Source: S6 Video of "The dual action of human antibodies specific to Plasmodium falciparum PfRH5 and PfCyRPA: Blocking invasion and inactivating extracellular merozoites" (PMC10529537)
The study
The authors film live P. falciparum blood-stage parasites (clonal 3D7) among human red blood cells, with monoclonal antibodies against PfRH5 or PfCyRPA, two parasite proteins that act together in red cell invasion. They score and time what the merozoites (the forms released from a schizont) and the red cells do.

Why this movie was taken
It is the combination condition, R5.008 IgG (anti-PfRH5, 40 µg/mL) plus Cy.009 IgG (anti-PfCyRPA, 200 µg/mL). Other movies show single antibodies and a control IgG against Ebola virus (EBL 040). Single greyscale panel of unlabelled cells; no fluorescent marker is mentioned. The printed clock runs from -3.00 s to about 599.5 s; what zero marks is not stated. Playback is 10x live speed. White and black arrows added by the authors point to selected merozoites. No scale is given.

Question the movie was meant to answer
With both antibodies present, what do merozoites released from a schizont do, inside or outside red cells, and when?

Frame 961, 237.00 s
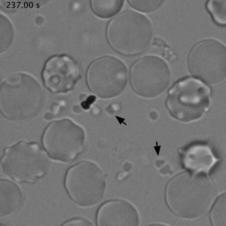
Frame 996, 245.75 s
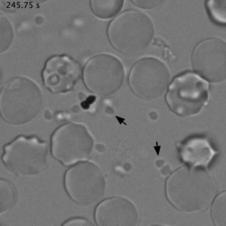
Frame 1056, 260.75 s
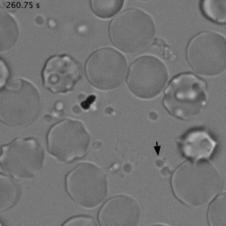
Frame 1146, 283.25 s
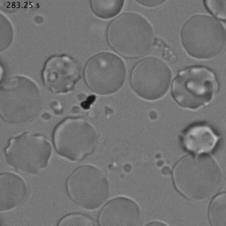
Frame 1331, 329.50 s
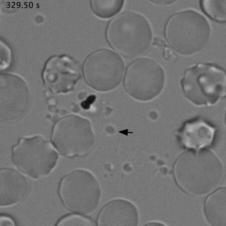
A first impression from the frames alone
Shape change is asynchronous and may follow contact history or distance from the residual body. Seen: the two companions that had shared the invaded cell's contact site change early (from about 226 and 263 s), as do parasites near the haemozoin. The isolated merozoite, with no clear red cell contact from about 107 s, stays round until about 426 s. Inference: engagement with a red cell, perhaps with rhoptry discharge, may start a clock; a local factor near the residual body would give a similar order. The sample is small and histories before 107 s are uncertain.

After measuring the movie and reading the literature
Stranded malaria parasites change shape at different times
Malaria parasites stranded outside red cells in antibody change shape minutes apart; contact with a red cell is not needed, and whether early contact speeds the change cannot be settled from these few films.

Three tests this question needs could not be run: blinded scoring, contact histories before the merozoites settle, and merozoites without red cells. What follows is limited by that.

With both antibodies, merozoites left outside red cells do not change together. Of nine followed, eight change between about 226 and 440 s and one is still round at 600 s. Asynchrony is real and recurs in the three scoreable sister films. Two details need correction: the isolated merozoite elongates briefly at 300-317 s, and at most one of three merozoites scored near the haemozoin is early.

Distance from the residual body has no detectable effect: no relation in S6 under three scorings, or in S4. The samples are small, and the haemozoin moves about 70 pixels before settling.

Contact is harder. Counting any contact before onset, nothing is found (p=0.19). Counting only sustained early contact, the three such cells are the first three of nine (p=0.024), which goes against my first reading. That result falls to p=0.095 if the cell right of the haemozoin is timed at 232 s, and to 0.17 or 0.56 under other plausible contact labels. In S4 the two docked cells rank second and third of eight. Pooled, S6 and S4 give one-sided p=0.003 or 0.011, but labels were set after seeing the films and two of the cells are neighbours.

Other cases point the other way. In S4 the first to change touches no red cell. In S5 the partner held against the red cell stays round to about 498 s while its outer partner changes by about 327-340 s. In S2 a wedged cell changes after two others, although one of those lies near a rim. So contact is neither necessary nor enough for early change; whether it shortens the delay on average is unresolved.

The source paper says contact is not required for pseudo-rings with these antibodies, and S4 Fig shows widely spread stage times. It also reports that merozoites which invaded and regressed convert reliably. Figs 1-4 and S2-S4 were opened; none plots onset by contact history or distance.

Best reading, about 70%: antibody-triggered change, cell by cell, with a broad spread in which contact is not the main factor. About 25%: early or deep contact shortens the delay. The cause of the spread, and any role of rhoptry discharge, are not visible. Asynchrony and independence from contact are already in the source paper; only the possible speeding effect is left, as a question.

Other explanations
1. Early, sustained or deep contact shortens the delay without being required: about 25%. For: the S6 and S4 orderings above; the two companions of the invader are among the first; the source reports that merozoites that invaded and regressed were the only ones reliably converting in Cy.003 and Cy.007, and that RON2L-treated attached merozoites convert. Against: S5 inner partner, S2 wedged cell, S4 first changer; the association weakens to p=0.17-0.56 under other plausible labels and rests largely on two adjacent cells. Rhoptry discharge is not visible in any film.
2. Local factor near the residual body: about 5%. For: one cell right of the haemozoin may be early (about 232 s); without the companions rho is +0.36 to +0.61, not significant (n=7). Against: no relation in all nine under three scorings, nor in S4 (rho 0.06, p=0.88); two cells touching the haemozoin are late in S6. The haemozoin travels about 70 px between 90 and 160 s, so distance to where it settles is a poor exposure measure.
3. Detection: focus, overlap and time of settling shift individual onsets by tens of seconds (right-of-haemozoin cell 232, 320 or 344.5 s). It can alter the order but cannot remove the asynchrony of cells in clear view.
4. Lysis: unlikely; GFP is kept in R5.004 pseudo-rings (S3 Fig), not tested in this combination.

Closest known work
PMC10529537 (source, opened): same pseudo-ring conversion and spread; says contact is not required; left open is whether contact changes the delay, which it does not plot. PMC12116788 (opened, passages only): rapid change of merozoites into amoeboid forms after invasion; the passages concern intracellular parasites. PMC4344246 (opened, passages only): live imaging of blocked invasion; R1-treated merozoites bind and deform but do not progress to rings; no contact-timed onset in those passages. PMC6602525 (search abstract only): earlier anti-PfRH5 antibodies whose videos the source re-examined.

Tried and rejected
My first draft said contact does not explain the order; retesting with sustained early contact gave p=0.024 in S6, so that claim was withdrawn. My claim that S2's early cells were free of red cells was also weakened: one is near a rim. Automated onset alone: jumped to red cell edges or missed pseudopods in several cells. Any-contact label: no relation, but it counts contact made just before onset. Distance: no relation. S3: too crowded. S7: free cells viewed stay round, so no order to test. Six searches found no closer paper.

